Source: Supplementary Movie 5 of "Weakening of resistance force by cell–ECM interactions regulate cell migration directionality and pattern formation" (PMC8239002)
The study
The authors culture normal human bronchial epithelial (NHBE) cells in controlled starting shapes and ask how the extracellular matrix around the cells affects their collective migration and pattern formation.

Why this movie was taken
It is the Matrigel-covered condition of a 2D migration assay. NHBE cells were seeded on a dish through a circular hole in a PDMS membrane and left for 4 h; the membrane was then removed, growth factor-reduced Matrigel was laid over the cells, and medium was added after it gelled. A companion movie shows the same circular pattern without Matrigel. Single panel, phase contrast, no fluorescent markers. The methods give live imaging every 5 min, but the spacing of the frames in this file is not stated. The printed clock runs from 0:20 to 113:35 and appears to be hours:minutes. Scale bar 100 µm.

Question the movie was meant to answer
How do the cells, and the outline of the group, behave over time when a circular patch is covered with Matrigel?

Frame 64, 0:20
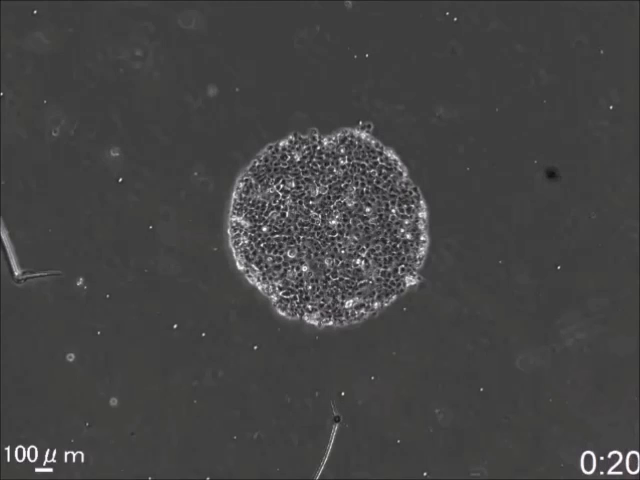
Human bronchial epithelial cells, probably basal-like progenitors as is usual for NHBE cultures, form a confluent disc about 1.1 mm across that keeps the shape of the hole they were seeded through. In the airway, such cells sit on a basement membrane, gripping laminin and collagen IV through integrins and each other through cadherin junctions. When a sheet like this gains a free edge, rim cells normally extend lamellipodia, and the cells behind follow, coupled by those junctions. Here the Matrigel overlay, rich in laminin and collagen IV, gives the cells matrix above as well as a dish below. It may supply adhesive ligand, resist movement, or be remodelled by the cells, so the test is whether the edge advances evenly, stays put or breaks into separate outgrowths.

At 0:20 the sheet has barely responded to its new freedom. Cells are small, tightly packed and similar from centre to rim, with no evident radial elongation. The edge is nearly smooth, and its bright phase halo suggests thick, poorly spread cells. The few bumps and one small pointed protrusion on the rim could be early protrusive cells or irregularities left by peeling the membrane. The surrounding dish is essentially free of cells, so later outgrowth should come from this disc.

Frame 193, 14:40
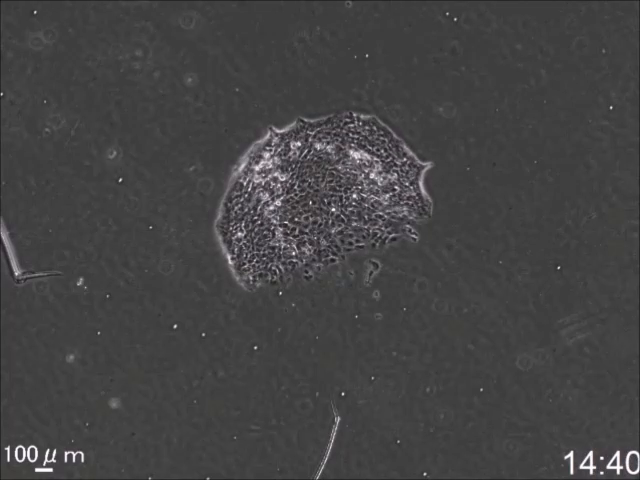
The sheet has broken its circular symmetry by moving as one polarised group, which was not among the outcomes I listed earlier. Interior cells already drift toward the top within the first 2 h, and keep doing so at roughly 15–25 µm/h until about 12 h, while the outline at first changes little; polarity therefore spreads through the group before the rim shows it. From about 5 h the whole right and lower-right side loosens and withdraws. The upper-right margin re-advances after about 10 h, but the bottom stays back, so by 14:40 the disc is a dome with a broad front and a ragged rear. The front has gained only about 50–150 µm while the rear has retreated by up to about 350 µm, so the patch covers roughly 15% less area: its cells have shifted and probably packed closer. By 14:40 the drift has died away.

Front cells now form a smooth margin with concave arcs between pointed tips, suggesting contractile actomyosin cables anchored at adhesions. The thick, bright cells once at the rim lie behind this margin. Rear cells are looser, and a few are left behind, so adhesion and junctions probably yield there under traction. Whether uneven Matrigel or spontaneous alignment of motility set the direction is unclear.

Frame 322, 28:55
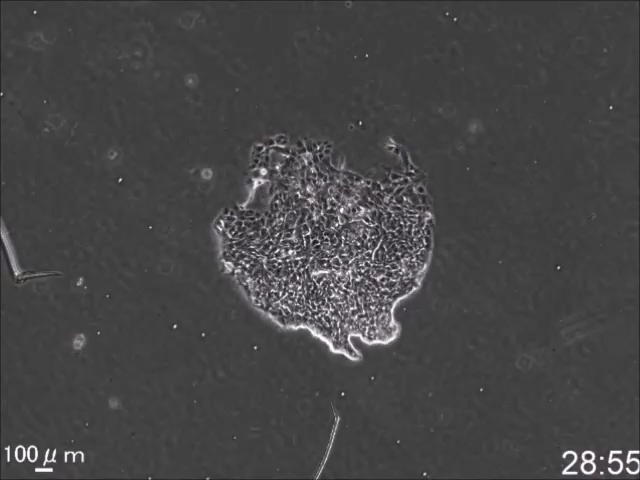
The group has reversed its polarity, so the one-way polarised migration in my last note was only a phase. Cells throughout the sheet now drift toward the former rear, fastest at about 40 µm/h near 18–22 h and below 10 µm/h by 28:55. Cells at the two ends of the former rear lead the return: the flanks advance first, then the concave margin between them fills quickly, by about 200 µm between 21:45 and 24:15, nearly restoring the disc. By 28:55 the new leading tip is about 400 µm ahead of the lowest part of the old rear, while the former smooth front has become ragged, with holes, strands and stragglers as cells pull away.

A fixed asymmetry in the Matrigel now explains the direction less well. The first front may have met resistance from gel, while the vacated ground offered open space or matrix the cells had laid down; spontaneous repolarisation, passed through cadherin junctions, is also possible. Apart from a few pointed tips on the left flank from about 17 h, the new margin stays smooth until about 24:15, then splits into thick, bright lobes with clefts, probably because cells that pull strongly outrun neighbours still held back by matrix or tension.

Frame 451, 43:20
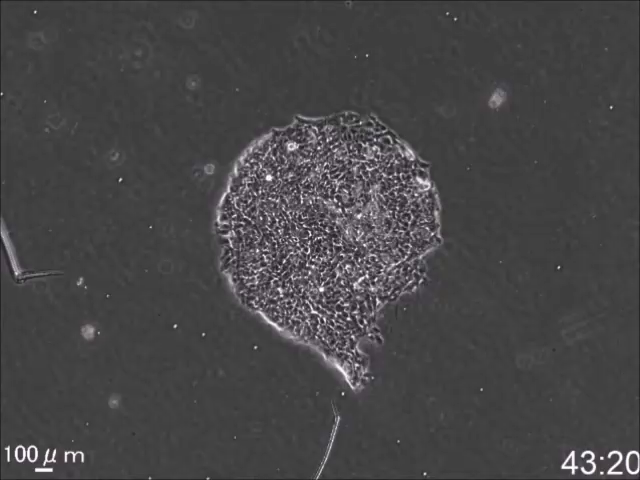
The sheet finishes its downward push and then repolarises again, now toward its first front, and its body turns before its fingers do. Interior cells stop drifting downward at about 31–32 h and move back at roughly 20 µm/h by 40 h, whereas until about 36:15 the lower lobes still lengthen into three multicellular fingers, the longest gaining roughly 180 µm. Finger cells therefore keep their own direction for some hours. The opposite side stays torn and sheds small clusters until cells refill it: gaps close between 36:15 and 40:55, the clusters appear to be reabsorbed, and by 43:20 a smooth, arced margin has largely re-formed. The fingers meanwhile stall; two lose their bright, thick edges and shrink or merge into a frayed flank, leaving one pointed tail.

This second reversal favours a polarity that switches spontaneously, perhaps when the front meets gel resistance and junctional tension reorients the cells behind. Each front may also reuse matrix deposited or remodelled earlier. Fingering occurs on only one side so far, so local Matrigel differences may still shape the edge. The disc is now about 1.3 mm wide yet densely filled, so division probably adds cells, though individual divisions cannot be resolved.

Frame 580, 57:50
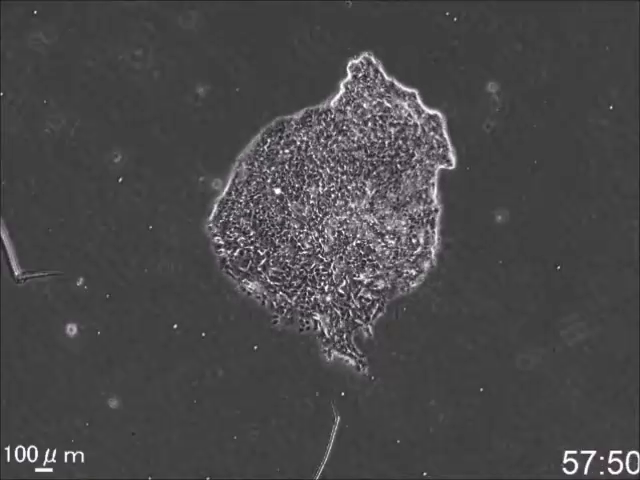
The sheet is now advancing toward its first front, and it does so as a multicellular outgrowth rather than an even rim. The edge there barely moves until 48:00, then thickens and a lobe pushes out at about 30 µm/h, gaining roughly 300 µm by 57:50, with a second blunt lobe beside it on the right shoulder. The upper-left rim between this lobe and the left corner advances far less. This weakens my suggestion that local gel differences confine fingering to one side: both poles can finger.

Polarity now turns rather than simply flips. From about 45–48 h cells throughout the sheet begin to circulate clockwise, at roughly 20 µm/h by 57:50, while their net drift swings from the top toward the right. The loose sector shifts the same way round: the frayed right flank seals into a smooth, bright margin by 57:50, while the lower-left margin, smooth at 43:20, loosens and sheds cells. Traction by front cells, passed through junctions, probably stretches the rear, where cells look larger and more elongated than the small, packed cells behind the lobes. The old tail stays anchored, thinning at its neck by 55:20, so its adhesions still hold.

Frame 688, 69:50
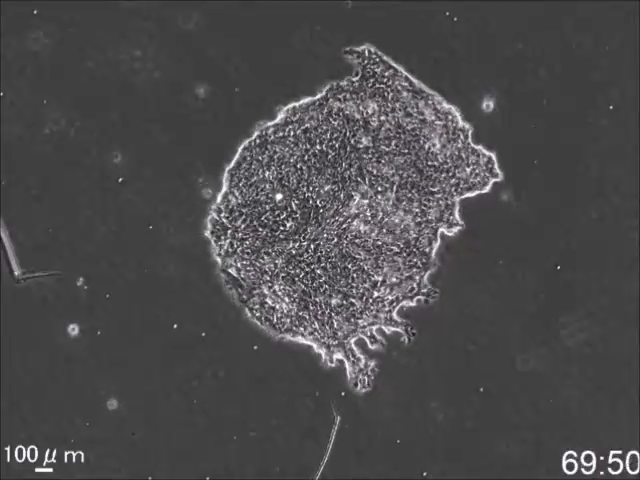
The sheet increasingly turns as one body, while its active front moves from the first-front pole toward its right flank. Cells circulate clockwise around a point near the middle, at about 20 µm/h early in this interval and about 30 µm/h by 69:50, as their net drift fades almost to nothing. In other epithelial colonies, coherent rotation can arise spontaneously without a confining boundary (PMC9943890). The top lobe's tip nearly stalls, gaining only about 40 µm, while the right shoulder grows steadily at about 20 µm/h into a blunt multicellular lobe whose base later broadens, probably as the circulating stream feeds it through cadherin junctions.

The loosened sector also moves clockwise round the rim: cells re-seal the lower-left margin while the left rim frays and withdraws slightly around 63:35, then recovers with a bright, continuous edge by 69:50.

From 61:50 the lower-right edge splits into short fingers separated by smooth, concave bays, consistent with contractile arcs spanning anchored tips. The old tail thins to a narrow neck around 63:35, but its cells then advance about 100 µm on a thicker stalk, so it is more than the passive anchor I described. The densely filled patch grows by about a quarter in area, probably with added cells from division.

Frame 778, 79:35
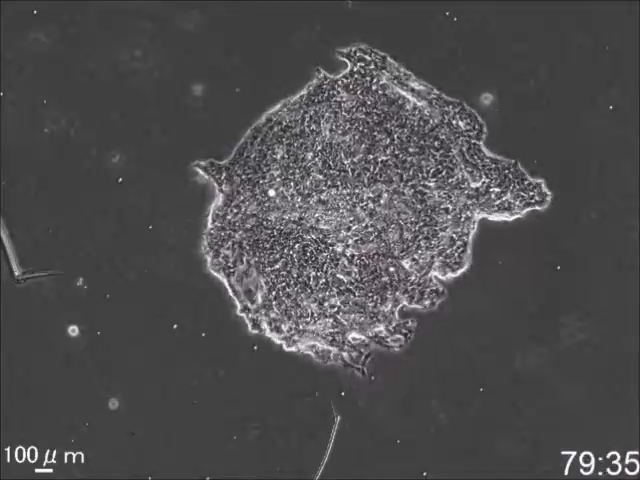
The sheet keeps circulating clockwise, at roughly 30–35 µm/h and with almost no net drift, while it pushes out at two nearly opposite places. A rotation shared by the interior and several local leading groups at the rim therefore coexist. Cells of the right lobe advance about 280 µm, faster before 74:45 than after, with a broad base that suggests followers keep feeding it. On the left rim, a new finger emerges by about 71:25 and extends until 74:45, then stalls and narrows between smooth concave margins, perhaps because contractile edges outpull its tip.

At the lower right, neighbouring fingers join: one cleft becomes an enclosed hole by 74:45 and shrinks to a slit, consistent with junctions re-forming between lobes and the gap closing by crawling or a contractile rim. One blunt lobe there broadens and fills the bay beside it. The old tail holds until 76:30, then shortens by roughly 80–100 µm into the body, so its adhesions probably yield. Meanwhile the upper-right rim loses its bright edge and a ridge appears behind it, suggesting flatter rim cells ahead of thicker, compressed tissue.

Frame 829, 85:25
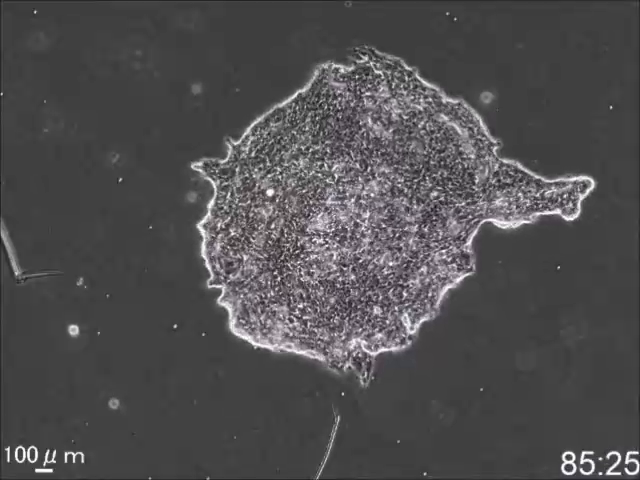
The sheet now concentrates its outward movement into one dominant finger, while its body goes on circulating clockwise. The right lobe's leading cells advance about 240 µm, fairly steadily at roughly 40 µm/h, while its sides draw in to leave a multicellular arm with a bright rim. Its tip splits into two points by 85:25, perhaps as rival leader groups pull apart. Densely packed cells inside the arm move outward at about the speed of its tip, so followers still stream in from the circulating body, probably held by cadherin junctions, while contractile cables may straighten its flanks.

Elsewhere, cells mostly smooth the outline. At the lower right, they progressively fill the bays between old fingers, leaving a short slit; they also close the notch at the top, and the lower-left margin bulges outward by up to about 100 µm.

The left finger pulls back by 81:35, then re-extends to about its earlier position by 85:25. The old tail also lengthens modestly again from about 82:30, so its shortening was not a lasting release. Such reuse of sites suggests persistent leader cells or locally remodelled matrix, and favours several semi-independent edge groups on a sheet whose interior shares one rotation.

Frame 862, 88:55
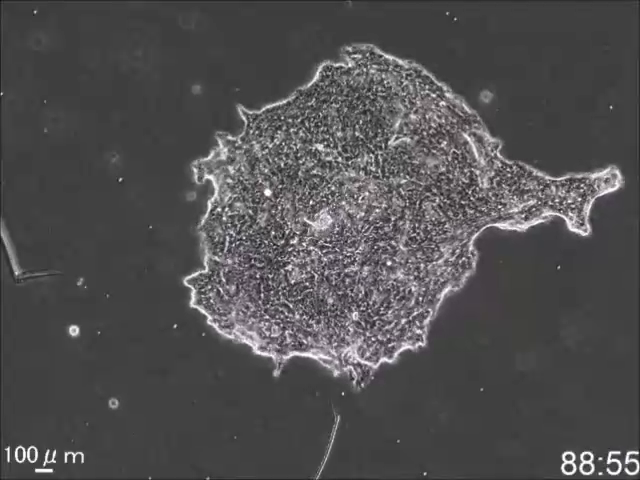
The sheet's edge is breaking into more protrusive groups while the dominant right arm keeps going. Its leading cells gain about 150 µm, close to their earlier pace, and the two points at its tip diverge into a fork with a smooth concave bay between them. This supports rival leader groups pulling apart, with a contractile arc probably spanning them.

On the left, cells of the lower-left rim build a blunt lobe that advances roughly 140 µm. The left finger hardly lengthens but broadens and frays into several points, and the rim between them loses its bright edge, probably as its cells thin under tension from both sides. New small spikes arise at the upper-left and lower rims, separated by concave arcs.

The lower-right slit closes by about 86:45. Inside, cells still circulate clockwise, and a compact bright patch sharpens at the still centre of that circulation, where little flow would carry it away. Curved ridges become clearer behind the upper-right rim. These may be locally piled or buckled cells where streams converge, though phase contrast cannot prove layering.

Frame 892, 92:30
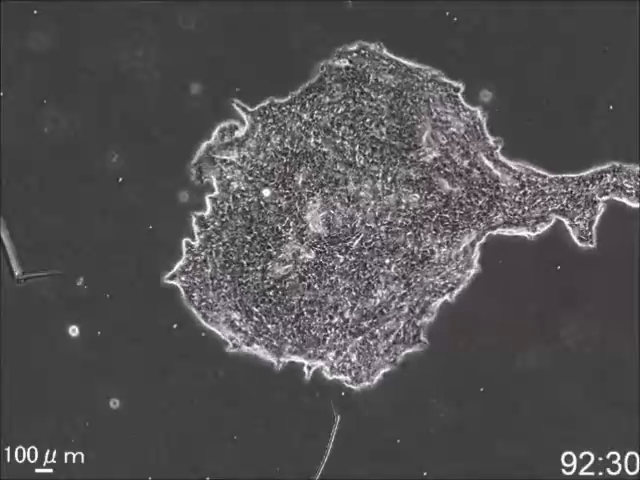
The sheet keeps extending in two opposite directions, and one branch of the right arm now wins over its rival. The upper branch's leading cells advance at about 45 µm/h until they leave the field soon after 91:10, so their later progress is unseen. The lower branch moves sideways by only about 70 µm. Followers keep the arm densely filled, and most probably commit to the upper leaders.

Lower-left cells gain roughly 110 µm, mostly before 90:45, and taper from a blunt lobe to a point. The rim above them, which I read as thinning under tension, instead regains a bright edge and steps outward in short spikes, so its cells can still protrude. The left finger's tip dims and frays while cells bulge beside it, refilling the bay above.

Inside, the compact central patch elongates close to the still centre of the clockwise circulation, which runs at roughly 35 µm/h, and a second appears beyond it toward the lower-left lobe, near aligned, elongated cells. Shear and convergence within these circulating streams could align cells and pile them up, whereas opposing pulls from the two outgrowths alone would more likely thin the tissue.

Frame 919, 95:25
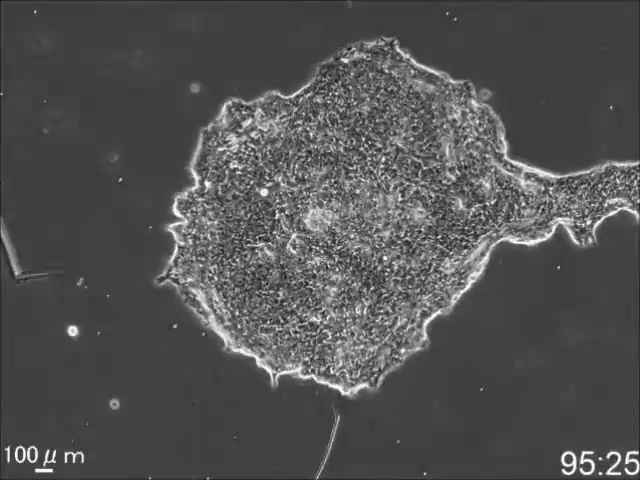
The sheet's left side switches from separate spikes to a joint advance that seals its own gaps. Cells at the upper left fill the frayed finger and the bays around it, mostly by 93:50, leaving a rounded, continuous margin. A small ring, probably a pinched-off gap, appears in the left notch by 93:50 and shrinks to a bright spot by 95:00, consistent with junctions re-forming between neighbours and the gap closing by crawling or a contractile rim. The left rim moves out by up to roughly 130 µm.

The lower-left point gains only about 40 µm and dims as its neighbours catch up, so its leaders are losing dominance. Most small lower spikes are also absorbed. On the right, the losing branch narrows and fades without advancing, supporting commitment to the upper branch, while the arm's base stays densely filled and broadens slightly.

Inside, cells keep circulating clockwise around the central patch, which persists and rounds up. The second patch breaks into small curved ridges, suggesting a transient pile-up rather than a stable structure, while another faint, compact patch appears between the centre and the arm.

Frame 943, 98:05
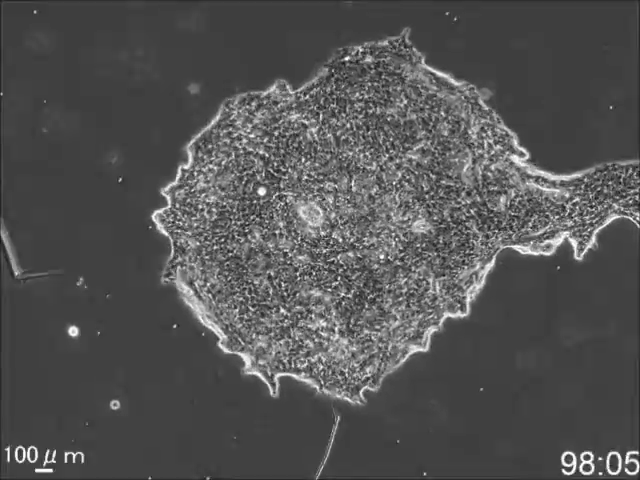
The sheet now advances along much of its rim at once, through many small leader groups rather than one dominant front. Left-rim cells move out by about 100 µm as neighbouring spikes merge into one point, while the lower-left point slips back by roughly 40 µm, confirming that its leaders have lost dominance. A sharp tip rises at the top by about 96:45. The lower-right margin moves out by up to 100 µm and, from about 97:10, becomes a row of points with shallow bays, as if leaders spaced along a contractile edge were pulling separately. Upper-right cells bulge over the arm's shoulder as a small knob.

I called the arm's lower branch committed to failure too soon: its edge brightens again and its tip advances about 80 µm, slanting back toward the body, so the arm still supports a second leader group.

Inside, the curved ridges disperse while the clockwise circulation continues at about 40 µm/h. The central patch, at its still centre, becomes smaller and more sharply bounded, probably a persistent mound with cells piled up or contracting together. The patch between it and the arm also sharpens.

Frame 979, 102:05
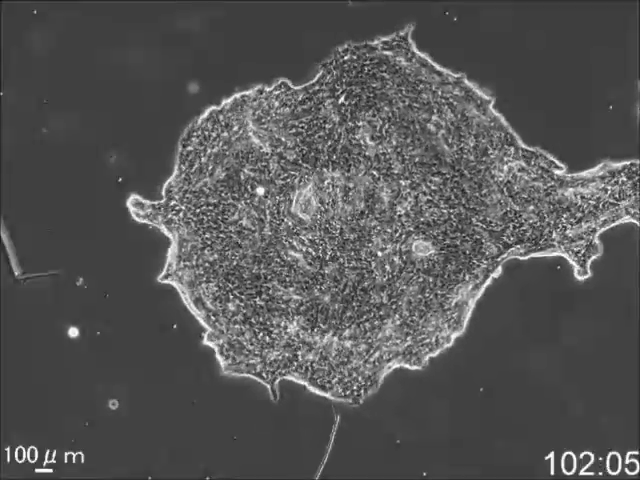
The sheet again puts its left-side effort into one leader group, while most of the many small fronts I described at 98:05 merge. From about 99:25 the left-rim point becomes a narrow finger, which gains roughly 150 µm with a blunt, bulbous end. Its neighbours join smoother margins, and the upper-left rim bulges out by up to about 80 µm. Lower-right points are mostly absorbed by 100:05, so those leaders were transient.

Cells of the upper-right knob slide about 240 µm along the shoulder into the arm's neck, broadening its base. They travel the way the clockwise stream runs there, and probably also find existing neighbours and matrix easier to follow than new gel. The arm's lower branch gains about 110 µm and swells at its tip, while the edge beside it straightens, suggesting tension.

Inside, the whole body circulates clockwise at roughly 40 µm/h, more slowly toward the middle. The central patch enlarges and elongates instead of continuing to compact, but shifts only slightly upward because it lies near the still centre. The patch between it and the arm sharpens into a rounded mound and is carried downward about 120 µm with the stream, and curved cell alignments between 99:25 and 100:05 fit the same shear.

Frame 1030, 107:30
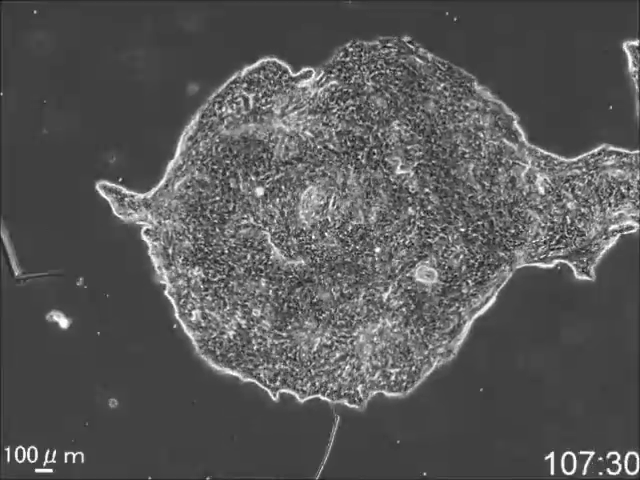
The sheet now spreads through broad rim bulges while keeping two opposed outgrowths, the right arm and the left finger. On the upper left and lower left, cells move out by roughly 100–130 µm and absorb most points and bays, so neighbours catch up with former leaders. The left finger's tip gains about 200 µm and sharpens from a blunt end to a point by 104:05, but its base advances too, so much of the gain comes from rim cells following it.

At the top, the sharp tip retracts by 103:00 and the rim stays ragged and dim, probably because its cells are flatter. The knob slides along the arm and is absorbed, while the neck widens by about 100 µm, suggesting continued cell supply. The arm's lower branch shortens, then re-forms a small point. A bright-edged outgrowth enters from the right after 104:05, possibly part of the unseen arm turning back.

Inside, the sheet is still circulating clockwise at roughly 40 µm/h. The rounded mound rides this stream downward another 150 µm or so, while the central patch, near the still centre, hardly shifts and softens. One rotation thus explains both movements.

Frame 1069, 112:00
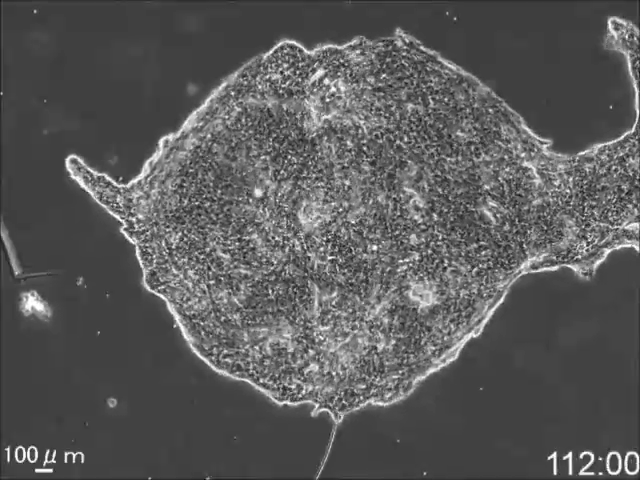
The sheet keeps its two opposed outgrowths while the rim between them advances and smooths. Left-finger leaders gain roughly 200 µm, about 45-50 µm/h, but the base follows by about 120 µm, so the finger itself lengthens less. From 108:25 cells fill the notch beneath it, leaving a straight lower flank, probably under tension along the edge.

Cells close the upper-left cleft mostly by 109:45, and the upper-right shoulder advances and regains a bright edge. On the right, the outgrowth is now visibly continuous with the arm, which confirms a returning side branch; its tip rounds while the arm widens beneath it, consistent with continued follower supply. The lower branch's point shrinks as the bay beside it fills.

Lower-rim cells meet a fibre by 109:45 and form a small point there, perhaps using it for adhesion.

Inside, the curved ridge disperses, and the clockwise circulation carries the mound about 100 µm further down while its outline breaks up, so its shape changes as it moves with the stream. The central patch again stays near the still centre.

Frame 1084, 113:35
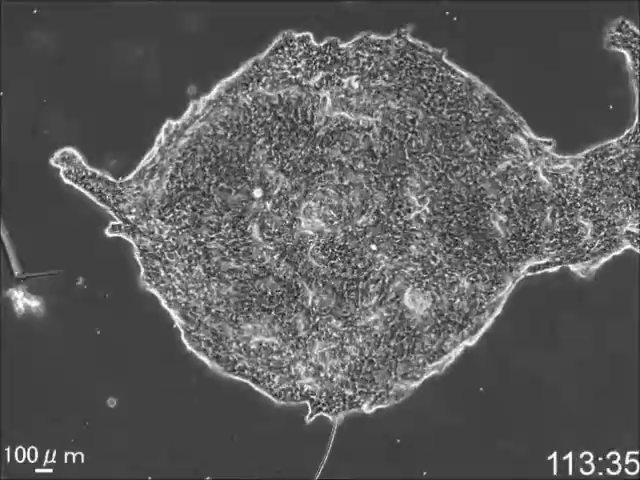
The sheet ends the movie still spreading by local leader groups at its rim and still circulating clockwise inside. The left finger's leaders gain roughly 100 µm, slightly faster than before, and their tip swells into a blunt knob, while the notch above advances only about 40 µm, so this time the finger itself lengthens. Just below its base, rim cells that had formed a straight flank push out a lobe of about 90 µm from roughly 112:25, so any tension there did not prevent a new leader group forming.

Top-rim cells advance about 60 µm. Along the arm's underside, cells fill the bay beside the fading lower branch, while the returning side branch barely moves.

Inside, the mound regains a compact, rounded outline. Cells lie in arcs around the central patch, as the circulation, still roughly 40 µm/h, would arrange them.

The body is now about 2.2 mm across, twice its starting width and still dense, which implies proliferation. Under Matrigel, this group reversed twice, then rotated while expanding through unequal, changing outgrowths; attributing that to the gel requires comparison with an uncovered patch.

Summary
NHBE cells move as a cohesive sheet, probably coupled through cadherin junctions and gripping matrix through integrins, though no molecule is labelled here. At 0:20 the group was a near-smooth, 1.1 mm disc. Its cells drifted toward the top while the right and lower rim withdrew, leaving a polarised dome by 14:40. The whole sheet then reversed, refilled the vacated ground by 28:55 and fingered at the bottom until about 36:15, although its interior had already turned back at about 32 h. From about 45–48 h a clockwise circulation built up; after about 65 h it replaced net drift and ran at roughly 30–45 µm/h to the end. On this rotating body, local leader groups pushed out multicellular lobes, first at the top, then on the right. The right lobe became a long arm growing at roughly 40 µm/h, forked by 85:25 and left the field soon after 91:10. Other points stalled, merged or were overtaken by neighbours, while a left finger grew from about 99:25. By 113:35 the body was 2.2 mm across, and the visible tissue covered about four times its starting area yet was still dense, so cell division probably contributed.

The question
Under Matrigel, the patch neither stayed a disc nor spread evenly. It first shrank slightly and shifted back and forth, then rotated while expanding through unequal multicellular outgrowths whose leaders changed. The frames at 0:20, 57:50, 88:55 and 113:35 show the loss of circularity and growth of the arms; 14:40 and 28:55 show the first reversal; the rotation is seen only by following cells over time. In the uncovered companion movie, cells flow outward in all directions from the start: a patch of similar size reaches about 3.9 mm² by 17 h, when the covered patch is about 0.85 mm², and fills most of the field by 42 h as a rounded sheet without arms or strong rotation. A companion movie also shows a covered triangle sending out branching fingers. The comparison therefore supports the cover slowing early spreading and favouring outgrowths. It rests on few patches, the uncovered one looks denser at the start and ends at 42 h, and neither gel uniformity nor matrix remodelling is visible.

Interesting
1. The whole group reversed direction twice before 43:20, and the second time its interior turned before its fingers stalled. Collective polarity may switch when a front meets resistance, or cells may reuse matrix left on vacated ground. I am confident of the reversals, not of the cause. Cell tracking with traction and laminin imaging, plus E-cadherin blocking, would help separate these.

2. The sheet settled into a lasting clockwise rotation while part of its stream fed the arm, where cells moved outward at about the speed of the tip. Spontaneous rotation without a confining boundary is known in another epithelium (PMC9943890); here resistance from the gel may act as a soft boundary. Confidence in the rotation is high, in its cause low. Replicates would show whether its direction is random, and labelled Matrigel, MMP inhibition and laser ablation of tip cells would test whether leaders open a path that the stream then uses.

3. A compact bright patch formed at the still centre of the rotation by 88:55, and another, nearer the arm, was carried downward as a rounded mound until 113:35. They may be piled-up cells. Companion 3D imaging shows covered tissue thicker, with nuclei at several heights, at 24 and 48 h, which makes layering plausible, but these patches were not imaged that way. Confidence is low. Confocal stacks with nuclear tracking and EdU labelling would distinguish piling from local proliferation.

